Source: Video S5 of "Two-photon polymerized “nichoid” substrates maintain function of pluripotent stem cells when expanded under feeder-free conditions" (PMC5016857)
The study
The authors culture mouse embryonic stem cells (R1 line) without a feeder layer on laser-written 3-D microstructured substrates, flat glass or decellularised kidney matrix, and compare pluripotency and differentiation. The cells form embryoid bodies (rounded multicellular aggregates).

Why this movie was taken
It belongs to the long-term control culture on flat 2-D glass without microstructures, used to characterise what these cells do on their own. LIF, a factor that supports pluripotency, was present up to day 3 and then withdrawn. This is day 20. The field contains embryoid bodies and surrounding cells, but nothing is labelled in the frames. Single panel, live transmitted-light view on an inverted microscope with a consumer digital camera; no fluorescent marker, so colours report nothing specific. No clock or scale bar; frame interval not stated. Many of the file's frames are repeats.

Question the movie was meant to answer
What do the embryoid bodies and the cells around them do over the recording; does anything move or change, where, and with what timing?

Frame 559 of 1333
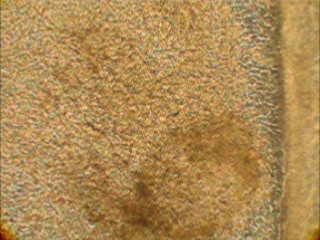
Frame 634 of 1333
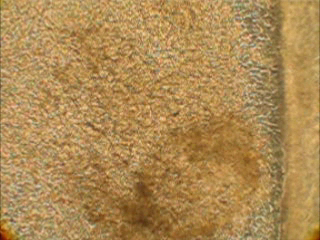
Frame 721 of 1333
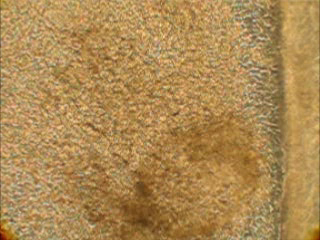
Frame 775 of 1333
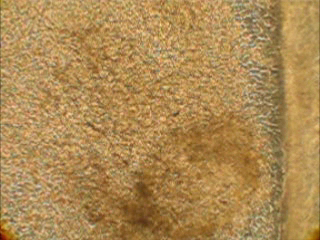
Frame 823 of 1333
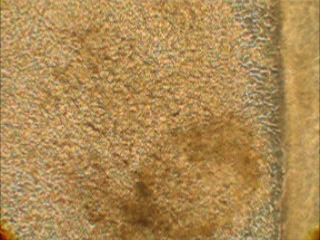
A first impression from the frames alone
The long intervals fit steps of about half the common cycle, as if a hidden pacemaker of about 19 frames drives the sheet with variable block. The notes compare long gaps with whole multiples of 39 frames, which leaves the commonest long gaps (51 to 60 frames) unexplained, because one dropped beat should give about 78. Arithmetic on the recorded beat times suggests a finer unit. With a unit of about 19.3 frames, the common interval is 2 units, the gaps of 54 to 60 are 3, the gap of 81 is 4 and the gap of 117 is 6. From 520 to 1297 all 18 beats fall within about a quarter unit of one fixed grid, including those after the gaps of 60, 54, 57, 81 and 57, so phase seems to survive the pauses. This would fit a faster focus conducting to the sheet mostly 2:1, with occasional 3:1 and 4:1, through weak coupling or long refractoriness. It weakens the notes' idea of simple dropped beats at a 39-frame pacemaker. The grid was fitted afterwards, the clustering near 39 makes part of the agreement automatic, and the earlier beats (notably the intervals of 51, 33 and 45) do not keep phase with it. A concealed early impulse that resets a 39-frame pacemaker is a rival.

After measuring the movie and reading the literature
Irregular heartbeat-like pauses show no hidden clock
A sheet of mouse stem-cell-derived beating cells paused irregularly in one movie, and although its later beats can be laid on a grid of half the usual interval, shuffled intervals fit such a grid about as well and no small twitch was seen at the first predicted hidden beat in 25 of 25 intervals.

What this movie cannot show comes first: it records motion, not voltage, so an impulse that moves nothing is invisible, and with 26 intervals the timing test would find a hidden clock with 3-frame jitter in only 47% of simulations.

The cells between and around the dense bodies contract together, 27 times after a beat already in progress at the start. The commonest interval is about 39 file frames, but 8 of 26 intervals are longer: 51, 52, 57, 57, 62, 62, 82 and 117. The first reader was right that six of these eight are not two or three cycles of a 39-frame rhythm.

The further claim, that the late intervals are steps of a hidden 19-frame clock, does not hold up. The late beats do give a best unit of 19.35 frames, with 17 of 17 tested beats within a quarter unit. But a sheet that mostly beats at 39 frames fits a 19.5-frame grid almost automatically. Putting the same intervals in random order, which destroys memory of phase across pauses, fitted as well in 31% of trials, in 48% when choice of window was allowed for, and in 89% over the whole record. The long pauses alone are not significantly nearer to multiples of 19.3 than random ones (p = 0.15). A continuous-tail model is preferred in the late part and ties overall.

Some results go the other way. Smoother random models are rejected (p 0.007-0.07), probably because they lack the sharp 39-frame peak; raw likelihood over all intervals favours the grid before its extra parameters are charged; and late phase agreement rises again at lag 8.

A blocked 2:1 impulse should fall about 19 frames after each beat. In 25 of 25 intervals no beat-like movement appeared there; adding 1% of a beat was detected in all 25. Later grid times showed no excess either (p = 0.42). Apparent tiny beats were video-compression refreshes every 120 frames, seen in the sister movies too.

None of three timed sister movies shows the grid; one has many irregular pauses, one mild ones, one is regular. The fourth was too weak.

The paper gives one rate and a regular trace; its marker figure has no timing. Irregular beating of similar variability is published for mouse stem-cell-derived heart cells with fibroblasts, where block was sought and not found.

Conclusion: the pauses are real and ordinary; their cause is untested. The hidden pacemaker over-reads 18 beats. I put a jittery, motionless fast focus at about 5%.

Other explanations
1. Focus at about 19 frames with 2:1, 3:1, 4:1 conduction (about 5%). For: late R 0.71, 17 of 17 within a quarter unit, smooth nulls rejected. Against: shuffle p 0.31, window-corrected 0.48, whole record 0.89; no twitch in 25 of 25 first slots. Needed and not possible here: voltage or calcium imaging; an impulse blocked at its source need not move the sheet.
2. Simple dropped beats of a 39-frame pacemaker as sole account (about 5%). For: 82.5 and 117 are near 2 and 3 cycles (2 of 8 long gaps). Against: the other 6 of 8 are 1.3-1.6 cycles.
3. Concealed early impulse resetting a 39-frame pacemaker (about 10%). For: gives gaps between 1 and 2 cycles. Against: no premature movement survives codec control; not tested electrically.
4. Competing foci (about 5%). For: the left part usually leads and beats 61 and 1042 are weak at lower left and upper right. Against: the lead is mostly under one 3-frame sample; amplitude does not predict the next interval (r -0.05 to -0.14).
5. Frame timing artefact (unlikely): uniform kept frames, none identical; S6 is regular. Frames dropped by the camera cannot be excluded without timestamps.

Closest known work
Nearest: PMC4736407 (opened): mouse ES-derived cardiomyocytes with adult cardiac fibroblasts beat very irregularly (interspike CV 40.5%; 38% here); Poincare plots were used to look for propagation block and none was found. Same: ES-derived muscle among other cells, irregular intervals, same block question, negative answer. Differs: defined co-culture, electrodes. Left as new here: nothing of biological weight, only a negative test of the half-cycle grid in one movie.
PMC9541716 (opened): murine cardiomyocyte cultures with fluctuating intervals, long pauses and changing activation direction. Differs: primary cells, electrically mapped; no half-unit claim in passages read.
PMC8178324 (opened): video-measured interval variability in mouse primary and human ES-derived clusters; no multiples or block analysis in passages read.
PMC13174630 (opened): noise and subthreshold signals in sinoatrial cells near arrest; conceptual lead only.
PMC6773847 (opened at selected words): beat rate variability in human stem-cell cardiomyocytes; cites a 2016 murine ES paper not read.
I recall an older report of propagation failure in ES-derived cardiomyocytes; the search did not return it, so it is only a lead.

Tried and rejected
Small 'sub-beats' at 121, 241, 841, 1081 and 1321 first looked like concealed impulses. All fall at frame 1 modulo 120, appear at the right edge too, and all 20 small events flagged in S2, S3 and S6 do the same: codec refresh frames; they were excluded, so real movement exactly there would be missed. The jump at 1114 is field-wide and was treated as artefact. Bright spots near the right edge look like drifting debris (inference). The raised left-side signal at 980-1180 is slow. Isolated high local scores, for example 1105 (6.6) and 1237 (5.6), remain unexplained and do not recur at one place on the grid. A control slot at beat + 24.5 gave one high tile score (5.0) while the predicted slot gave 2.15. Beat amplitude v interval: no useful correlation. A check's Z percentiles were NaN and were replaced by a check. A check omitted the slot 19 frames after each beat; a check filled that gap.

